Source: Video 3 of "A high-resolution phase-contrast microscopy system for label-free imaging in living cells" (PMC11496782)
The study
The authors adjust a commercial apodized phase-contrast (APC) microscope, a form of phase contrast designed to reduce halos, and test how well it shows organelles in unstained living cells. They compare APC images with fluorescent organelle markers taken almost simultaneously.

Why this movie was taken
It is one of a set, each with a different organelle marker. It shows part of a living, uninfected Vero cell (African green monkey kidney) stained with LipiDye II (LD II), a lipid droplet dye. Left: APC, grey. Middle: LD II fluorescence, green. Right: merge. The two image types were taken 400–500 ms apart, so moving objects may be slightly offset. 100× oil objective, 37°C; one frame every 3 s for 2 min 15 s; the printed clock is minutes:seconds. Scale bars 20 µm. The caption, figure legend and duration identify the dye as LD II, but the main text cites Video 3 for endocytic vesicles and Video 4 for lipid droplets, apparently a numbering mismatch.

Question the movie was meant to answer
What do the structures marked by the dye look like in the APC image, and how do they behave over time?

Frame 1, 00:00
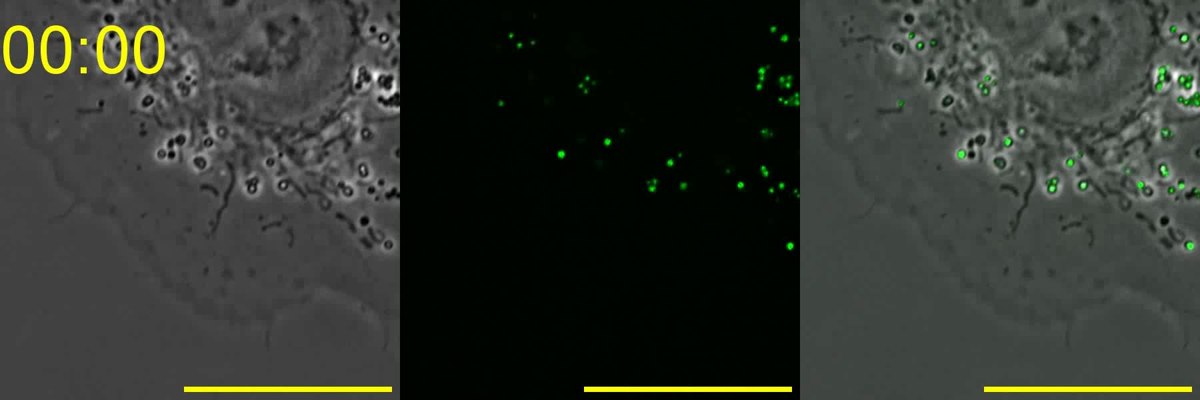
This flat epithelial cell stores surplus fatty acids and sterols in lipid droplets, neutral-lipid cores wrapped in a phospholipid monolayer. In other cells, droplets grow from the ER, pass fatty acids to mitochondria when fuel is needed, and can travel along microtubules. LD II partitions into their oily cores, while APC shows every organelle by its refractive index, so the movie tests which unstained bodies are droplets and how they move.

At the start, the cell holds a modest store of small droplets, around 1 µm across or less, in the thick, organelle-rich cytoplasm around the nucleus. Some sit singly and others in tight groups, especially beside the nucleus, and the thin outer lamella is almost free of them. The larger LD II-positive bodies have a bright centre, a dark rim and a halo, as expected for dense lipid, but many smaller ones, including a dim one at the outer edge of the organelle-rich cytoplasm, are plain dark dots; with a similar microscope in HeLa cells, droplets below about 0.45 µm look like dots rather than rings (PMC12914761). Other solid dark granules and pale-centred rings carry little or no LD II; they are probably late endosomes or lysosomes, most of which look dark by APC in Vero cells (PMC11930775). Shape alone therefore does not identify a droplet. Dark, unlabelled threads reaching into the lamella have the form of mitochondria, the longest about 7 µm. One frame cannot show whether the grouped droplets are tethered, or whether any are moving.

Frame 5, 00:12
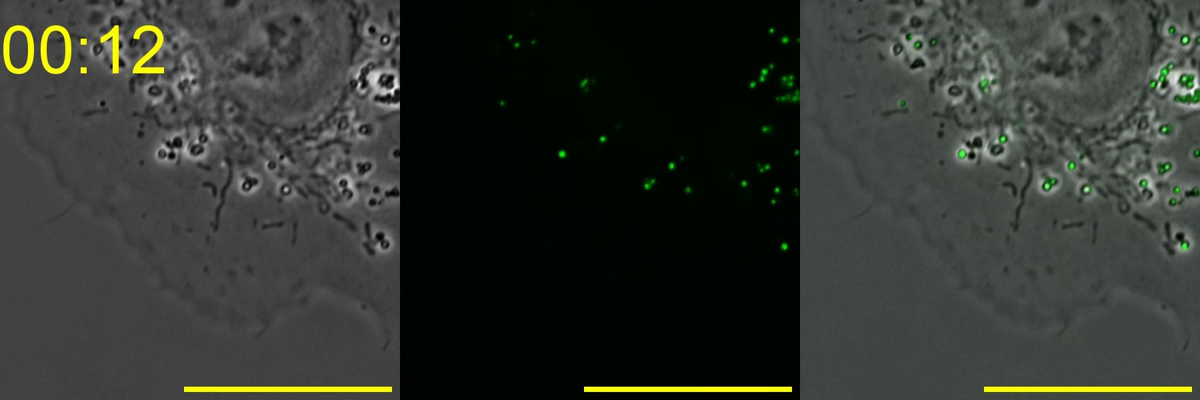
Over these 12 s the droplets mostly jostle in place, while unlabelled organelles make the largest moves. A solid dark granule near the outer margin runs about 2 µm toward the lamella, most of it between 6 and 9 s (about 0.6 µm/s), and comes to rest against a bright LD II-positive droplet that itself shifts only about 0.6 µm. Below the nucleus, a large, pale-centred vesicle stays put for about 3 s, then shifts roughly 1 µm nucleus-ward by 9 s and slows beside another droplet. An oval, dark-rimmed one turns and moves about 1 µm inward, fastest near the end. Such start-and-stop motion in both directions suggests kinesin and dynein pulling endosomes or lysosomes along microtubules, although neither motor nor track is visible.

The LD II-positive droplet near the large vesicle moves only about 0.6 µm, and the one among dark bodies at the margin hardly moves. A lipid-bearing group farther along rotates without separating, favouring attachment or shared confinement over chance overlap. Near the nucleus, a small LD II cluster looks more compact, but a focus change or overlap could explain this, so it is not evidence of fusion. The mitochondria-like threads bend and shift slightly; the longest remains intact.

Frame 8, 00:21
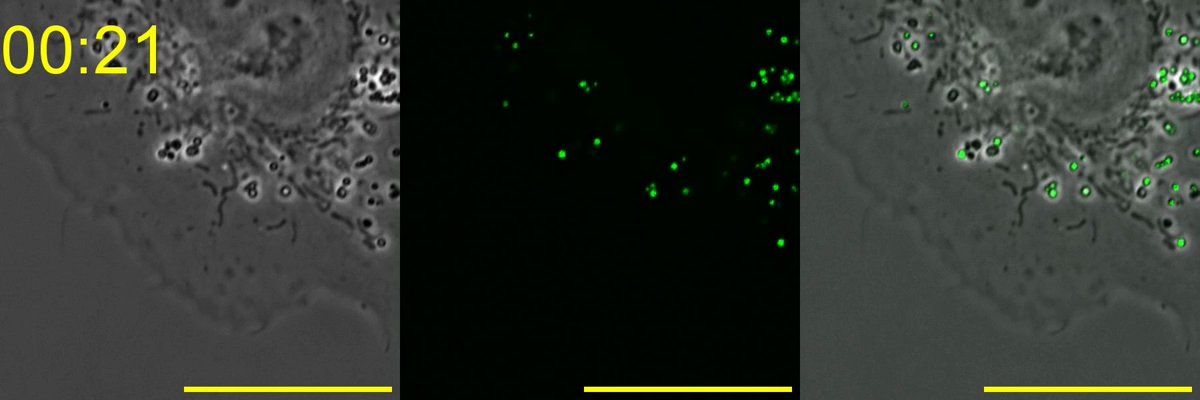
The lipid droplets stay local while neighbouring organelles are turned and bent, mostly by short pushes and pulls. The lipid-bearing group below the nucleus swings round mostly within the first 3 s, then largely holds its new orientation. This resolves two adjacent LD II spots beside a weakly labelled or unlabelled body, and their continued contact strengthens the case for attachment or confinement. The small LD II cluster nearer the nucleus also resolves into separate spots, which argues against fusion during its earlier compact phase. An unlabelled oval vesicle turns nearly a quarter-turn in the first 3 s, without travelling far. The longer move belongs to the solid dark granule at the outer margin, which leaves the bright droplet it had reached and backs almost 2 µm nucleus-ward, mainly in the last 3 s, so that contact was brief.

The longest mitochondria-like thread buckles into a sharp S-bend by 18 s, its outer tip drawing inward about half a micrometre, yet it stays continuous: bending, not fission. A short rod nearby curves too. Microtubule motors or movement of the cytoskeleton could compress such flexible organelles, but neither is visible here.

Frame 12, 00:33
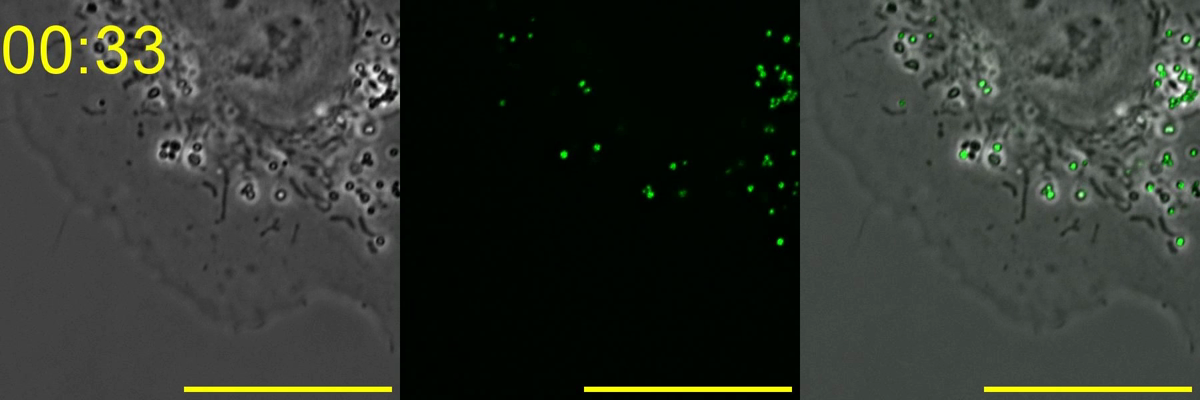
The longest mitochondria-like thread springs out of its S-bend within 3 s. It wavers, then ends almost straight while its outer tip stays nearly fixed. Such rapid recovery suggests an elastic organelle released from compression, or tension pulling it straight, and supports the earlier reading of bending without fission. Its shorter visible length may only mean that the inner end has left focus. A nearby short rod looks Y-shaped in the last frame, but this could be a branch or an overlap.

The solid dark granule that had backed away from the bright marginal droplet now runs about 4 µm nucleus-ward. It covers about 2.5 µm of this in the first 3 s, near 0.8 µm/s, then slows. A sustained run at this speed fits dynein carrying an endosome or lysosome along a microtubule. LD II-positive droplets move less, mostly half a micrometre or so, so the longer excursions remain non-lipid. At the cytoplasm's outer margin, a droplet and its dark, unlabelled neighbours tighten into a four-body cluster, mostly in the first 3 s, then hold together, consistent with contact or confinement. The large unlabelled vesicle next to another droplet shifts outward, mainly in the last 3 s.

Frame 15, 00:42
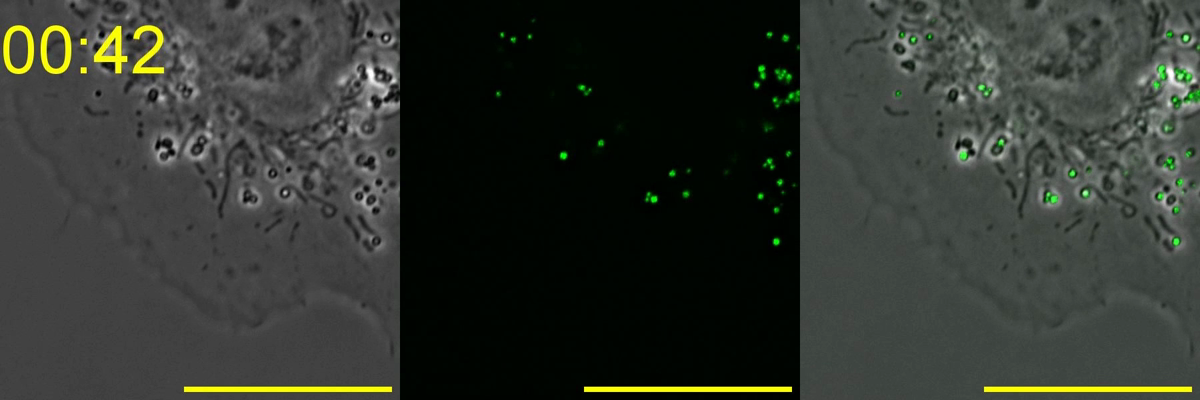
LD II-positive bodies now travel as well as jostle. The small, solid dark granule at the outer edge of the organelle-rich cytoplasm moves about 1 µm over 9 s, and its dim LD II spot travels with it. It may be a small droplet, though lipid inside a lysosome remains possible. Its slow, steady shift could be motor-driven or passive. Farther along the cytoplasm, an LD II-positive droplet beside a pale-centred vesicle also shifts about 1.2 µm outward.

The unlabelled dark granule from the outer margin makes another inward jump, about 2.3 µm between 33 and 36 s, then slows; it has now come about 8 µm nucleus-ward since 12 s in separate bursts, as expected for intermittent dynein transport. The large unlabelled vesicle swings around its neighbouring droplet between 36 and 39 s, then both shift nucleus-ward in apparent contact, consistent with tethering or a shared push. In the four-body cluster, the dark bodies rearrange while the LD II-positive droplet barely moves, so any attachment must be flexible.

The longest mitochondria-like thread kinks, then shows a curved inner portion reaching toward the nucleus, supporting the idea that this end had left focus rather than shortened. The Y-shaped rod resolves into a straight rod near a separate speck, favouring overlap over branching.

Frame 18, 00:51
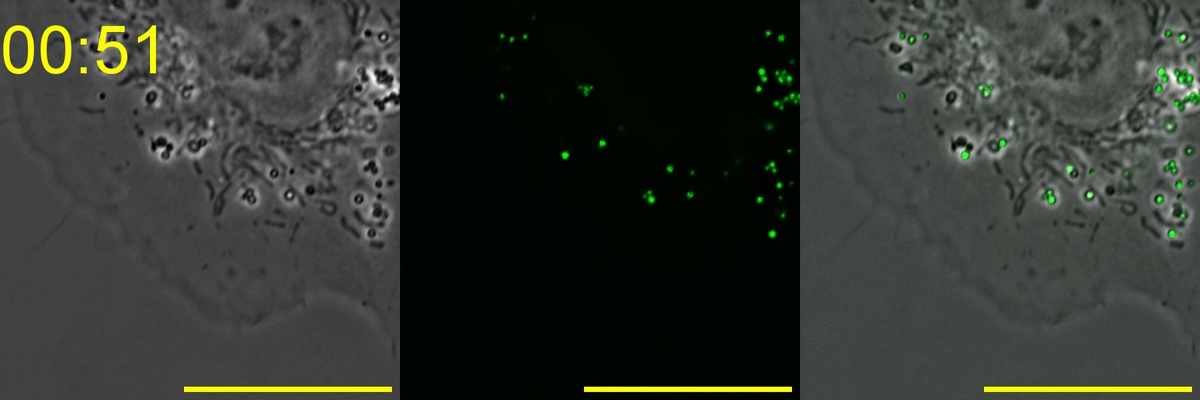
The mitochondria-like network is being reshaped faster than the droplets relocate. The longest thread's inner portion curls into an apparent loop by 45 s, then opens into a bent arc, while its outer tip stays nearly fixed, as if anchored. A short rod appears beside the thread at 45 s, and by 48 s the outer end looks doubled. If this is one rod, it slid outward about 2 µm in 3 s, a speed compatible with kinesin; the thread folding back on itself could look similar, so neither branching nor fusion is shown.

The LD II-positive droplet beside the large vesicle swings outward about half a micrometre, then returns by 51 s without losing contact, strengthening the case for a flexible tether. The lipid-bearing group below the nucleus rotates again, still together. A droplet near the outer edge of the organelle-rich region shifts about 0.7 µm nucleus-ward, mostly between 45 and 48 s, then pauses. The LD II-positive granule has nearly stalled. The small cluster beside the nucleus now resolves into about three spots, further evidence against fusion.

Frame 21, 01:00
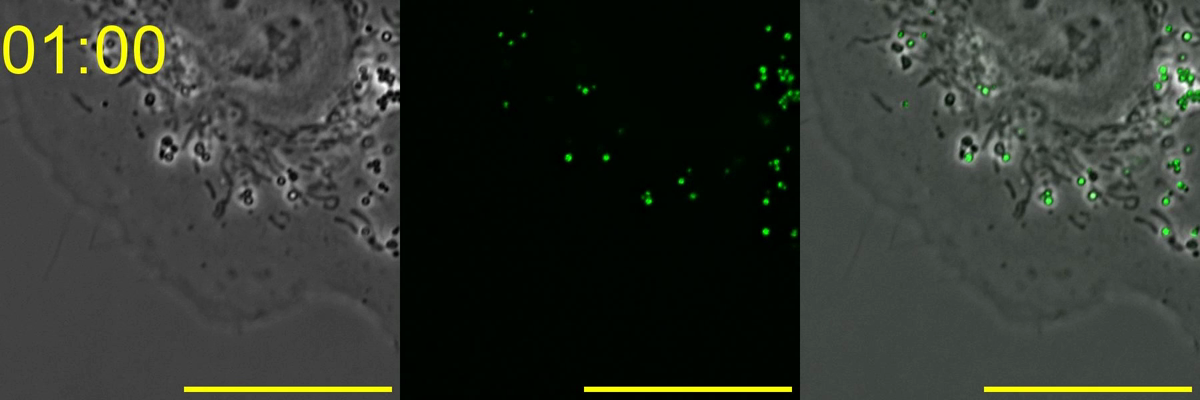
Lipid droplets can also travel. One LD II-positive droplet below the nucleus moves about 1.5 µm outward, most of it between 54 and 57 s, then settles back slightly beside a nearly stationary neighbouring droplet. At 57 s its LD II image lies about 0.8 µm from its APC body although the two were taken under half a second apart, so it was still moving and briefly exceeded 1.5 µm/s, well above the 3-s average of 0.5 µm/s. This fits a microtubule motor, probably kinesin given the outward direction, as shown for droplets in COS1 monkey kidney cells (PMC4976208), although a push from other organelles remains possible. The unlabelled dark granule that had come in from the margin moves another 2 µm or so and closes on the same spot from the other side. The two LD II spots stay separate, so this is an approach, not fusion.

The large vesicle and its droplet swivel through a large angle by 54 s, then shift outward together by about 0.7 µm at the end, further support for a flexible tether. In the four-body cluster, one dark body swings about 1 µm around to the droplet in the last 3 s. Meanwhile the stalled LD II-positive granule resumes moving as the nearby mitochondria-like rod bends and turns, perhaps because the surrounding cytoskeleton is moving both.

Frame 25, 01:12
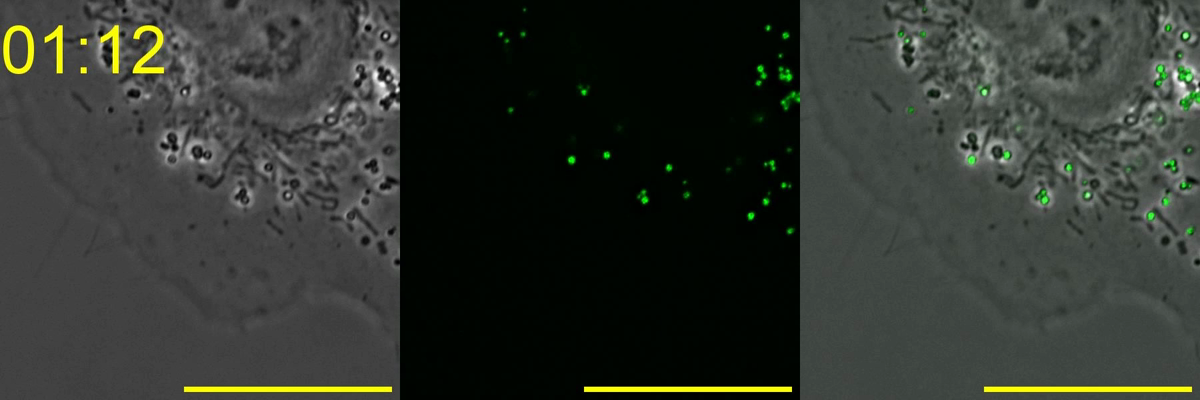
Lipid droplets now make runs toward the nucleus as well as outward. The bright droplet that began at the outer margin and edged inward at 45–48 s now moves about 2 µm nucleus-ward, 1.7 µm of it between 60 and 63 s, then stops near another droplet. Between 63 and 66 s, the droplet below the nucleus that had just run outward goes back about 1.6 µm at roughly 0.5 µm/s and then halts, leaving its neighbour almost in place. That departure argues against firm docking, and the reversal fits alternating kinesin and dynein, or organelles pulling on it.

The longest mitochondria-like thread loses its apparent anchor: its outer end swings back by 66 s, folding it into a hook that opens as the inner part straightens. It ends against or over the short rod, so fusion cannot be judged.

The large vesicle and its droplet rotate in contact, while the LD II-positive granule moves about 0.6 µm, then stalls. An unlabelled vesicle nearer the nucleus slides over 1 µm in the last 6 s.

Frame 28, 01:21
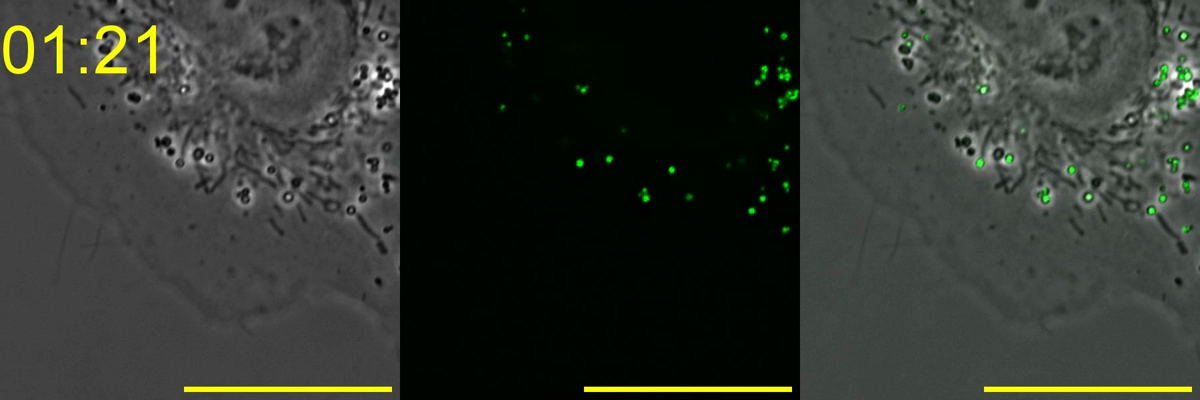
Motor-like long transport also carries organelles outward, alongside looser local contacts. Near the cytoplasm's outer margin, another unlabelled dark granule, apparently the same one throughout, travels about 4 µm into the lamella, mostly between 75 and 78 s, then halts and slips slightly back. At roughly 1 µm/s in that burst, kinesin-driven transport of an endosome or lysosome is likely. The bright droplet that had moved in from the margin stays almost where it stopped.

The four-body cluster opens into a chain: its LD II-positive droplet swings about 1 µm toward the large vesicle within 3 s, while the dark bodies shift the other way. It stays close to its nearest neighbour, consistent with a flexible link. The large vesicle and its own droplet barely move.

The outer end of the longest mitochondria-like thread now forms an X with what is probably the short rod, favouring crossing over end-to-end fusion. The LD II-positive granule creeps about 0.7 µm outward, mostly by 75 s. The dark granule that came in earlier, now beside a droplet below the nucleus, moves about 1 µm outward, then returns, leaving that droplet nearly in place.

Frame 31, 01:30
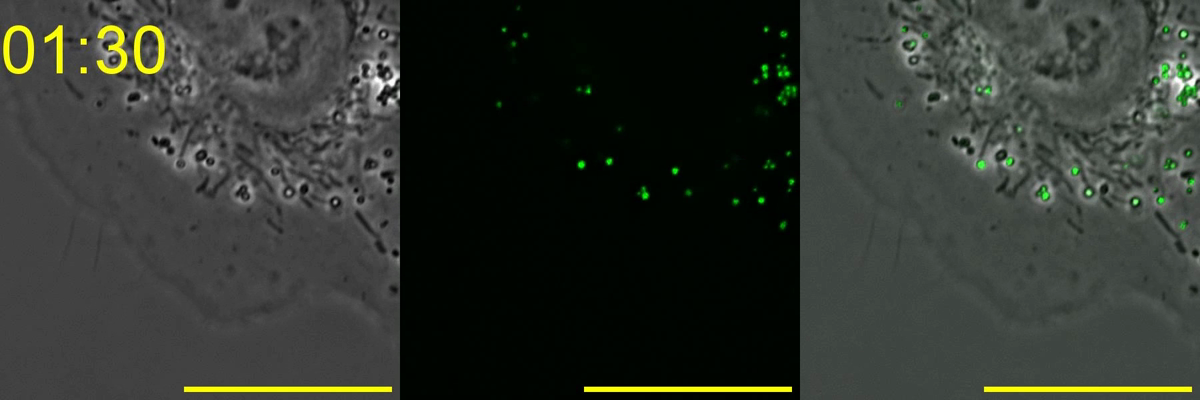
The bright droplet that began at the margin makes another burst-and-stop run, while other droplets loosen from their neighbours without merging. It leaves a nearby droplet between 84 and 87 s, travelling almost 2 µm sideways and inward at about 0.6 µm/s, then slows. Its companion barely moves, so bulk flow is unlikely. The run stays within about 0.3 µm of the line that the unlabelled dark granule followed nucleus-ward at 21–33 s. Two different organelles taking one route a minute apart suggests a shared microtubule or bundle, although a gap between other organelles could guide both.

In the organelle-rich region on the lamella-facing side of the nucleus, two close LD II spots gradually move from about 0.8 to 1.6 µm apart. The small cluster beside the nucleus resolves into two side-by-side bodies by 90 s, each with an LD II spot, again showing that closeness there was not fusion. The large vesicle and its droplet still turn in contact.

The X of the short rod and the longest mitochondria-like thread opens by 87 s, which favours crossing, but the thread's end stays against or very near the rod, so contact is not excluded. Nearby, a kinked thread straightens within 3 s, probably by release or tension.

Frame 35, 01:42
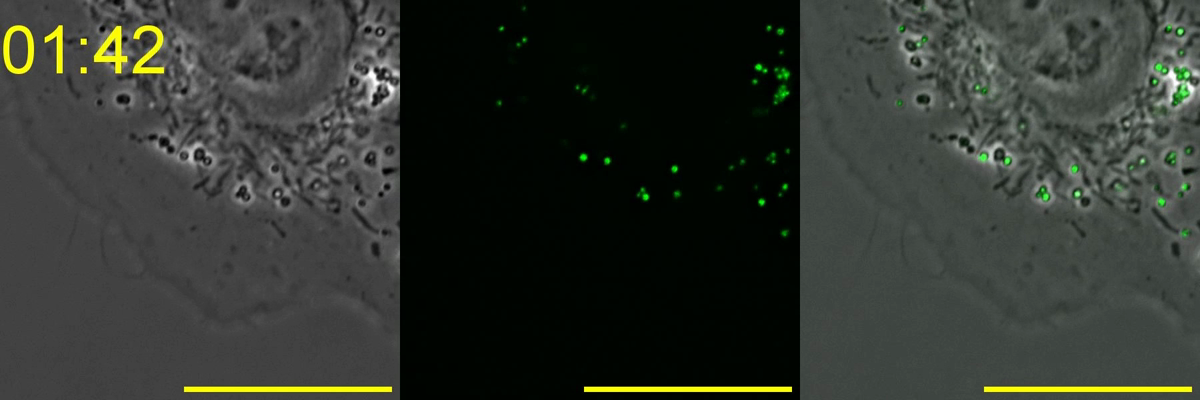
Lipid droplets keep forming close, changing associations. Below the nucleus, an unlabelled dark body swings about 2 µm round its neighbouring LD II-positive droplet, mostly between 93 and 99 s, and comes to rest against it. The droplet shifts only about 1 µm, so the two are not simply carried together. A short-lived endosome or lysosome contact is possible, but chance crowding would look similar. On the lamella-facing side of the nucleus, two LD II-positive droplets close from about 1.3 to 0.7 µm apart, one of them beside a dark vesicle.

The droplet that has been working inward from the margin moves about 2 µm more nucleus-ward while its LD II signal fades. It has probably risen or sunk out of focus, because lipid use should not dim it within seconds. It is now nearly 9 µm from where it began, the longest journey of any droplet here.

The droplet at the end of the dark chain jumps about 0.7 µm toward the large vesicle in the last 3 s, as the chain's outer member edges toward the lamella, again suggesting loose linkage. An unlabelled oval body near the LD II-positive granule hops about 1 µm outward between 96 and 99 s; that granule stays put. Mitochondria-like threads form a U, but overlap prevents judging fusion.

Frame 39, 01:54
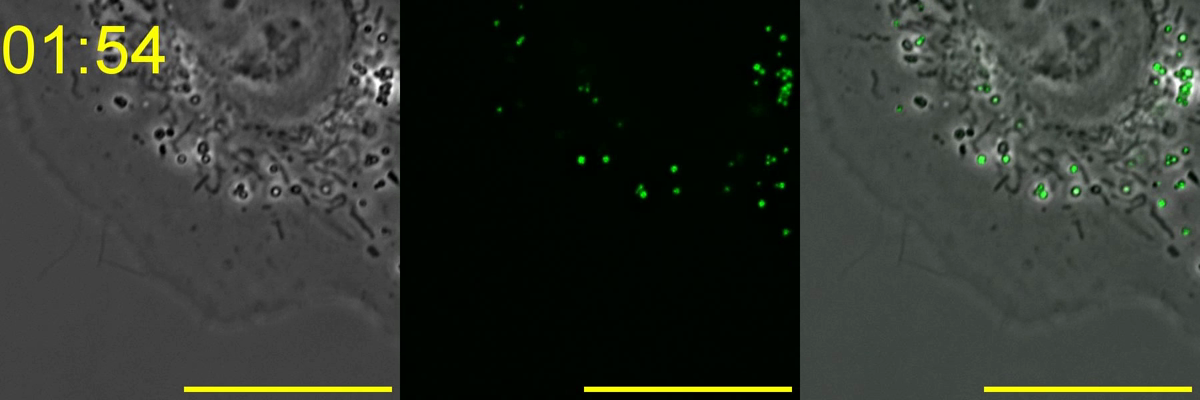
Contacts between lipid droplets and dark, unlabelled organelles prove brief here, while two droplets meet each other. The two that had been approaching on the lamella-facing side of the nucleus touch by 108 s: their LD II spots become one elongated spot about 1 µm long, twice the length of either alone. It stays elongated at 114 s, so this is contact or overlap; fusion should round it up.

The dark body that had just come to rest against a droplet below the nucleus leaves by 105 s, moving about 1.3 µm sideways, then stays apart while the droplet shifts less than half a micrometre. Between 108 and 111 s the chain folds into a compact group of dark bodies, its outer member apparently swinging about 1.5 µm round. Its LD II-positive droplet stays behind, now about 2 µm from the nearest body, so the earlier flexible link was temporary, or only crowding. By contrast, the large vesicle and its droplet turn again without parting.

Beside the nucleus, an LD II-positive ring becomes distinct by 108 s, about 1 µm from the small cluster, where a faint blurred spot lay before; it probably came into focus, as new droplet growth within seconds is unlikely.

A mitochondria-like rod in the lamella bends and then straightens, while the U-shaped thread keeps its form, suggesting that its ends are restrained.

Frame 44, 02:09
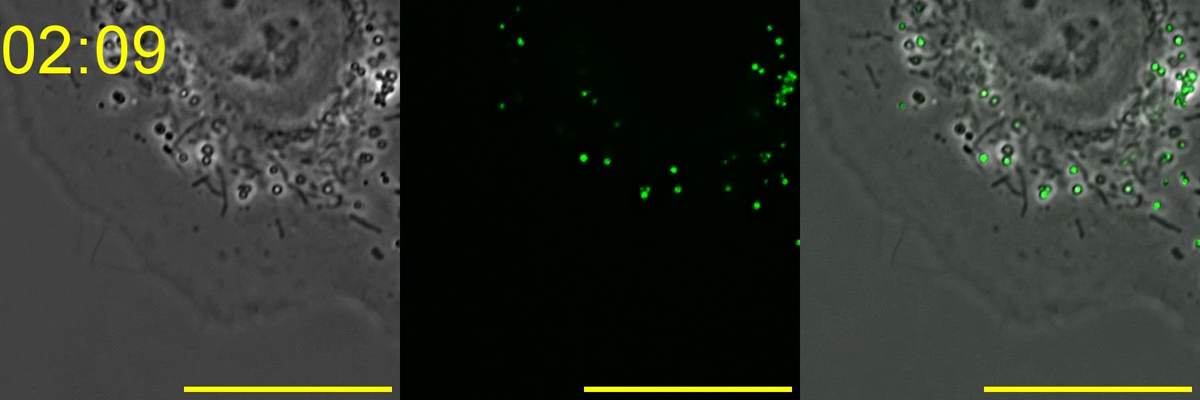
The mitochondria-like threads make the sharpest change. The U-shaped thread keeps its bend until 120 s, then opens by 123 s, and a nearly straight arm reaches about 2.5 µm farther into the lamella, a tip speed near 0.9 µm/s. The arm curves at 126 s and partly straightens again, so it is flexible. The earlier suggestion of restrained ends now needs correcting: any restraint was temporary, or the U was two overlapping threads. Elastic release or kinesin pulling would fit the speed; with a second piece left beside the arm, neither fission nor simple unfolding is established.

Most LD II-positive droplets hold their places meanwhile, but one at the outer end of the cytoplasm shifts about 1.6 µm outward, mainly between 117 and 120 s, another burst-and-stop move. The compact dark bodies loosen into a chain pointing at their former droplet partner, still without clear contact. Beside the nucleus, an LD II-positive droplet becomes a crisp, bright-centred ring at 129 s, probably by entering focus. The large vesicle and its droplet remain paired.

